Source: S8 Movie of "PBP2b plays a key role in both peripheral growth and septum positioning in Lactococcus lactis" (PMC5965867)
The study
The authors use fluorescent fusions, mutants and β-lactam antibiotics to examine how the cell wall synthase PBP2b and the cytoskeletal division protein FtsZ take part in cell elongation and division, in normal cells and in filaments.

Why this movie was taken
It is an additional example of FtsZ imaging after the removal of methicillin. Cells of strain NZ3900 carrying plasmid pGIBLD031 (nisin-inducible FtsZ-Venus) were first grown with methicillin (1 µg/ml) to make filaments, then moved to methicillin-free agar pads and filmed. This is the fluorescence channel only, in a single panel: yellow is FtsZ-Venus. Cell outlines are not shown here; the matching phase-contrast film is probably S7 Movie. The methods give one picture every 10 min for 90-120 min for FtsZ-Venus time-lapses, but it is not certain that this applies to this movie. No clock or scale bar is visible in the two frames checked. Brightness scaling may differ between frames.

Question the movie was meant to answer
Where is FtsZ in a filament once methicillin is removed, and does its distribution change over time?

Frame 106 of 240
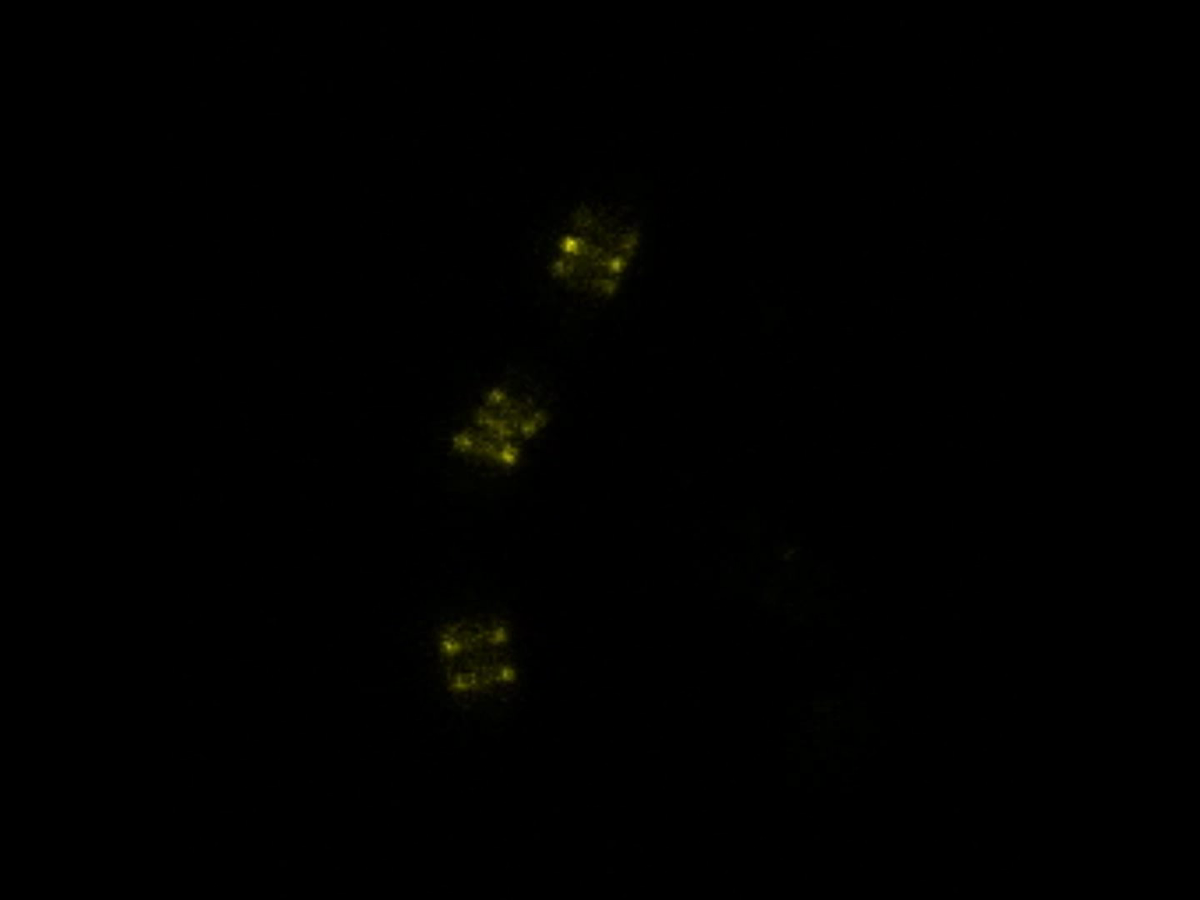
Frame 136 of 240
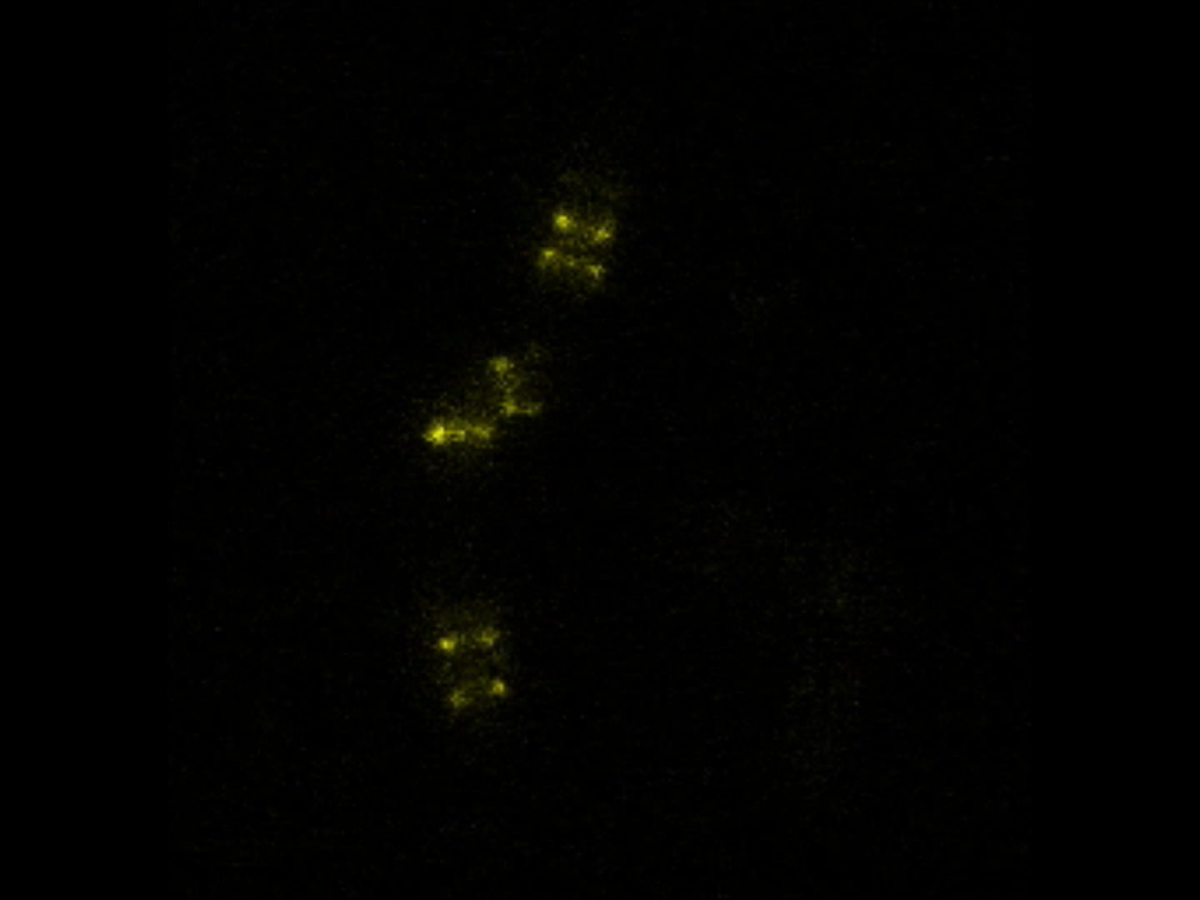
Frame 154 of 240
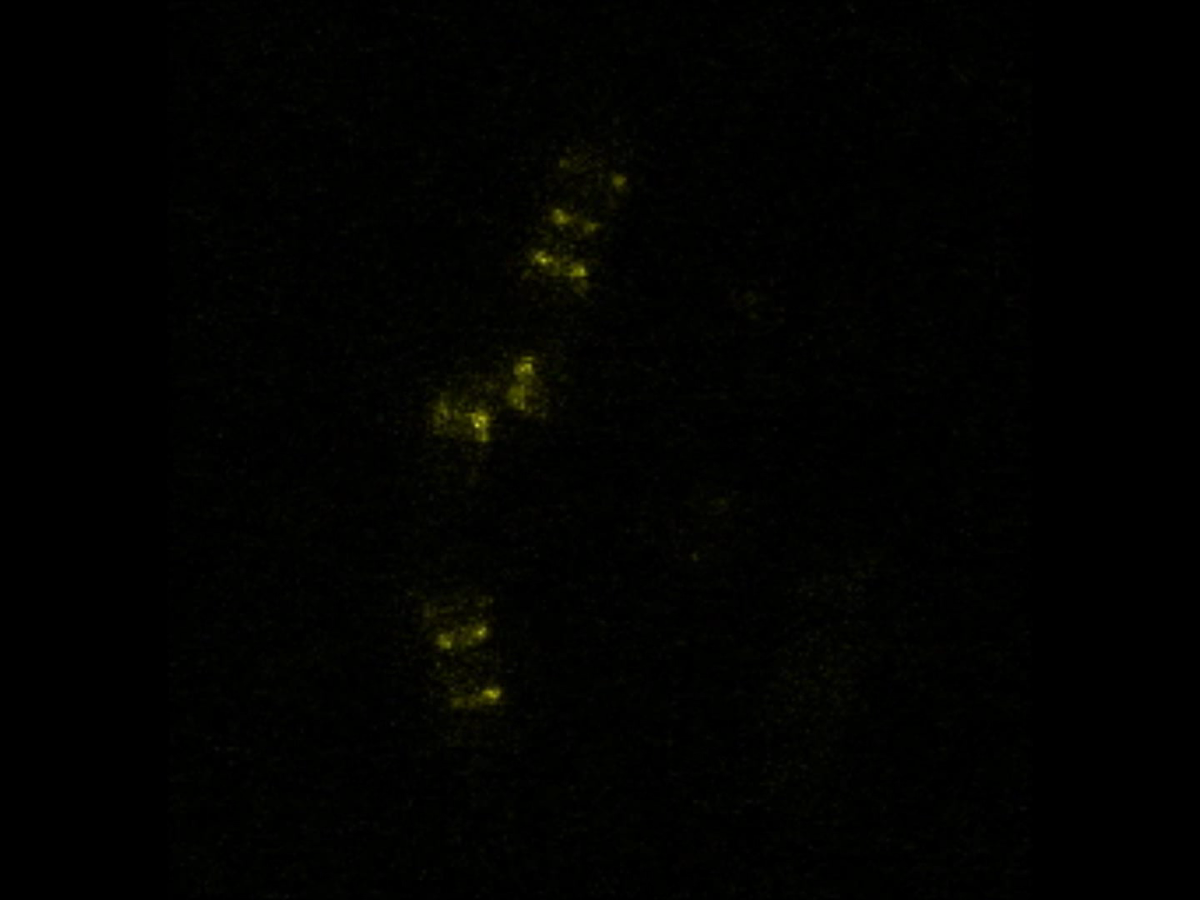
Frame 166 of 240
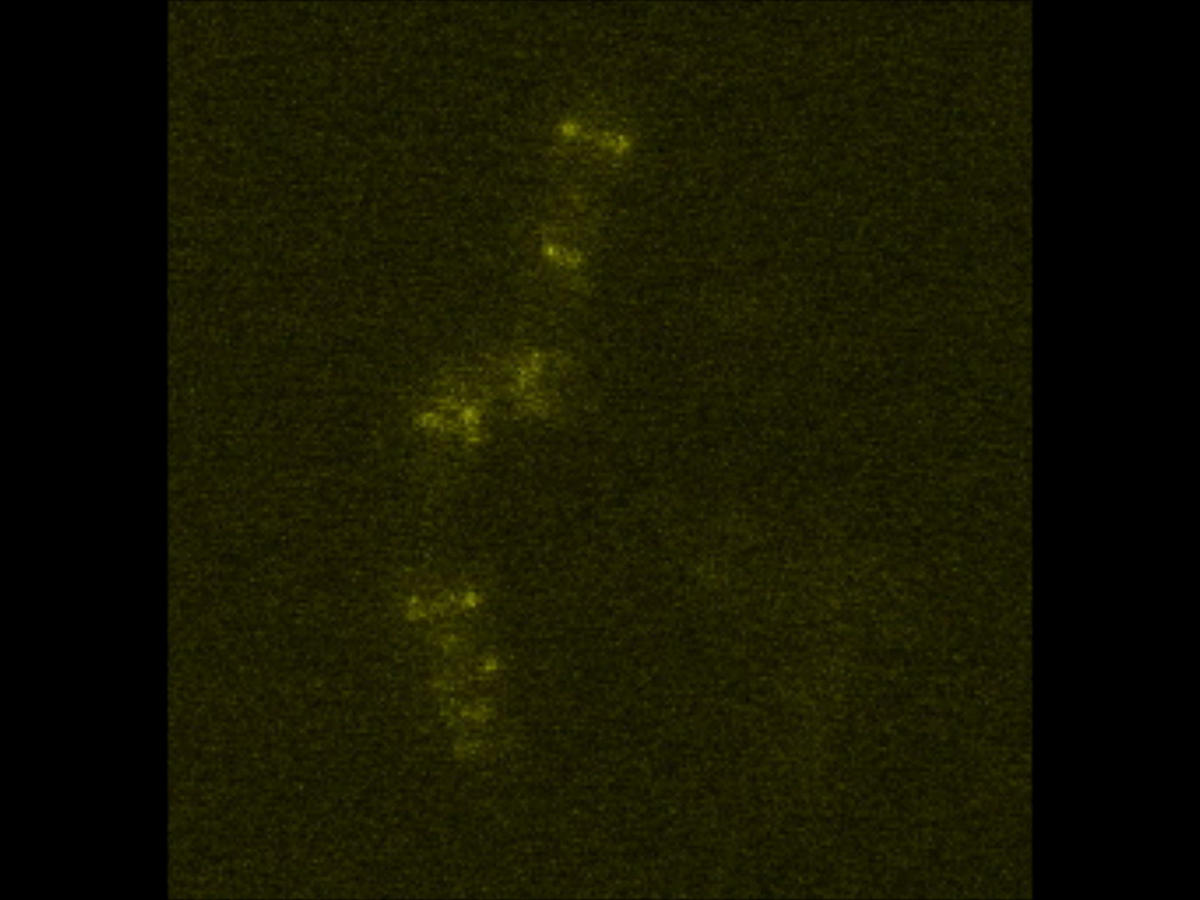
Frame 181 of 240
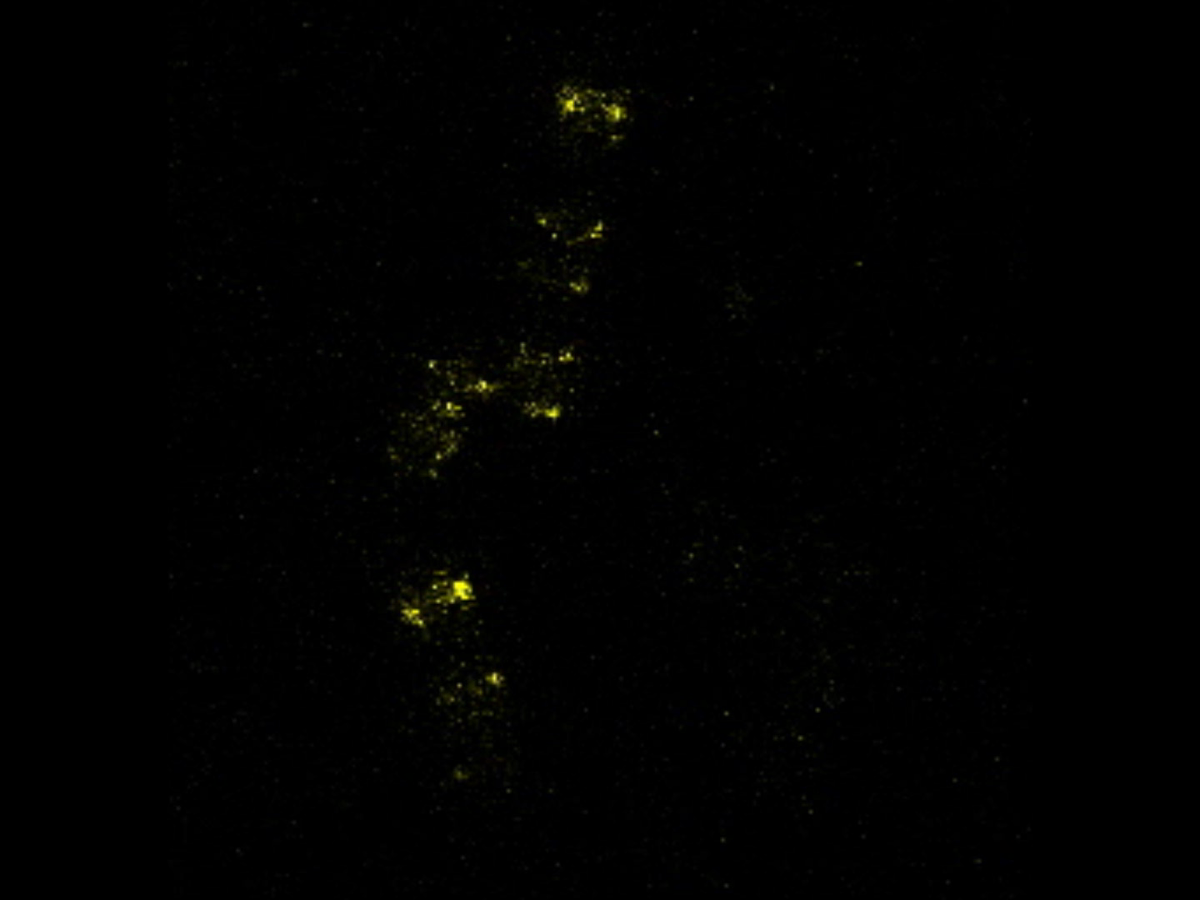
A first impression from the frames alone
Both sister rings become division sites and enclose a small intercalary cell. Frames: one FtsZ site per cell splits into two parallel rings (106-136). In both end cells the two sisters narrow together (154) and are then lost or reduced (166-181), while FtsZ appears on wider wall outside and between them. The matching phase-contrast film, per the notes, puts necks at both sister sites and a short compartment with its own FtsZ band between them. Established knowledge: in ovococci the mature ring normally stays to close the septum while new rings move out to daughter equators, so the parental midcell should divide first. Inference: after methicillin, the parental midcell is skipped and both derived rings mature. This happens in two end cells and perhaps a third, so it may be a rule of recovery and not an accident. It would give unequal cell sizes and small cells that may contain little DNA.

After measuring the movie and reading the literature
Paired rings both divide one recovering bacterial cell
In one of four measured bacterial cells recovering from methicillin, a single FtsZ ring split in two and both rings pinched the cell at about the same time, cutting out a piece of about normal newborn size; the other three cells first divided at a central or older ring.

The first reader proposed that, in a recovering Lactococcus filament, both sister FtsZ rings become division sites, the parental midcell is skipped, and small, perhaps DNA-poor cells result. What cannot be tested here comes first: there is no membrane or DNA label, so septum closure, DNA content and cause stay open. I registered the fluorescence to the matching phase film and measured rings and necks along each cell.

In the bottom cell the core observation holds. One ring splits, the pair separates from 21 to 62 px, and a phase neck sits on each ring from t8. The necks deepen together (9.4 and 7.2 px at t10; 19.2 and 15.6 at t11), with none between. That is 1 of 3 compartments here, and 1 of 4 reversion compartments measured.

The others differ. In the top cell the central of three bands carries the first neck, and one lateral band follows about five exposures later. In the middle cell the neck lies between its separating rings, and the sister sites constrict later. One S5/S6 cell divides at an older ring and later at its flanking ring. In one clean untreated cell the same kind of profile puts the neck between the rings (135/199 px, neck 165); a second untreated cell is not decisive. A general rule of recovery is therefore contradicted.

Two further inferences fail for the end cells. The inner bottom ring lies at 0.48-0.52 of its length, so the geometric midcell is used; the ring that split was off-centre. And the intercalary pieces are not small: 1.73 and 1.47 um at t12 on an approximate scale, near the newborn lengths in Fig 1A, and they lengthen about 1.4-fold, at least as fast as their short siblings. The exception is a 1.1 um piece from the middle cell.

My reading, inferred rather than shown, is that overlong compartments hold rings about one newborn length apart, and neighbouring rings constrict in overlap. A mature ring plus an early lateral ring remains a live alternative for the bottom cell.

The paper already describes central then lateral constriction, and Fig 5A shows several necks open at once; its schemes keep a dividing ring between two laterals, and S7 Fig stops at 100 min, before these double necks deepen. E. coli filaments regaining FtsZ also use all stored sites and give normal-length cells. What is left is one cell in which a doublet gives two constrictions: a small new case of a known kind. Membrane and nucleoid markers in many filaments, sorted by length, would settle it.

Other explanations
1. General recovery rule (midcell skipped, both derived rings mature): contradicted by 3 of 4 cells. About 0.04.
2. The bottom cell is also a mature ring plus an early lateral ring, hidden at the doublet stage. For: outer neck seen first (1.7 px, t7). Against: the inner neck overtakes it by t10 and no second lateral comparable to the top cell is resolved early. Not excluded; about 0.4, and it would make the strict form disappear while leaving overlapping division.
3. A cross-wall between the bottom rings without a visible neck: phase cannot exclude it; no neck there through t12 and the piece is still single in outline at t15. About 0.1.
4. Misregistration or display artefact: offset stable from t3, close ring-neck agreement at t8-t10. Below 0.03.
5. Plasmid-borne FtsZ-Venus disturbing division: 1 clean untreated cell with the fusion divides canonically; a joint effect with methicillin is untested. About 0.15 as contributor.
6. DNA-poor minicells: for the two end-cell pieces, size and growth speak against; not tested with a DNA marker; the 1.1 um middle piece remains open.

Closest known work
Nearest: PMC5965867 (opened), the source: same filament, overlapping central and lateral constrictions. Left as new: one cell in which the two rings of a doublet both constrict with no neck between.
PMC5061873 (opened, passages): E. coli filaments regaining FtsZ; all potential septation sites become active and give normal-length cells. Same: several stored sites are used. Differs: rod-shaped species, FtsZ depletion, no ring splitting.
PMC6386697 (opened, passages): S. pneumoniae nascent FtsZ rings move outward from a mature septal ring. Same: flanking rings. Differs: untreated, septum stays in the middle.
PMC8687745 (opened, passages): EzrA depletion or excess in S. pneumoniae gives misplaced or multiple rings and minicells without DNA. Differs: genetic change.
PMC7078482 (abstract only): B. subtilis minD mutants keep polar FtsZ rings.

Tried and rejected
Measurements against my reading or not decisive: the second untreated cell has a neck between its rings at t7 (151; rings 89/193) but at t8 the neck (165) is close to one ring (183); the cell bends. In the S5/S6 cell weak early necks at 224 px (t4) and 253 px (t5) near the later flanking ring vanish at t6 before a neck returns at t9. In the bottom cell FtsZ at t11 shows five peaks in a rescaled frame, so ring loss there cannot be judged. The middle cell yields a 1.1 um piece.
Method failures: a first segmentation took in background, replaced by a dark threshold, which gives approximate lengths. Offsets at t0-t2 and in late S5/S6 frames were unstable. End-of-line necks in a check (such as 0.04, 0.84) are gaps to neighbours; top-cell fractions include some neighbour. Middle-cell profiles after t10 cross a fold. Only one S5/S6 cell was profiled; Venus-PBP2b movies were not opened (limit of five).

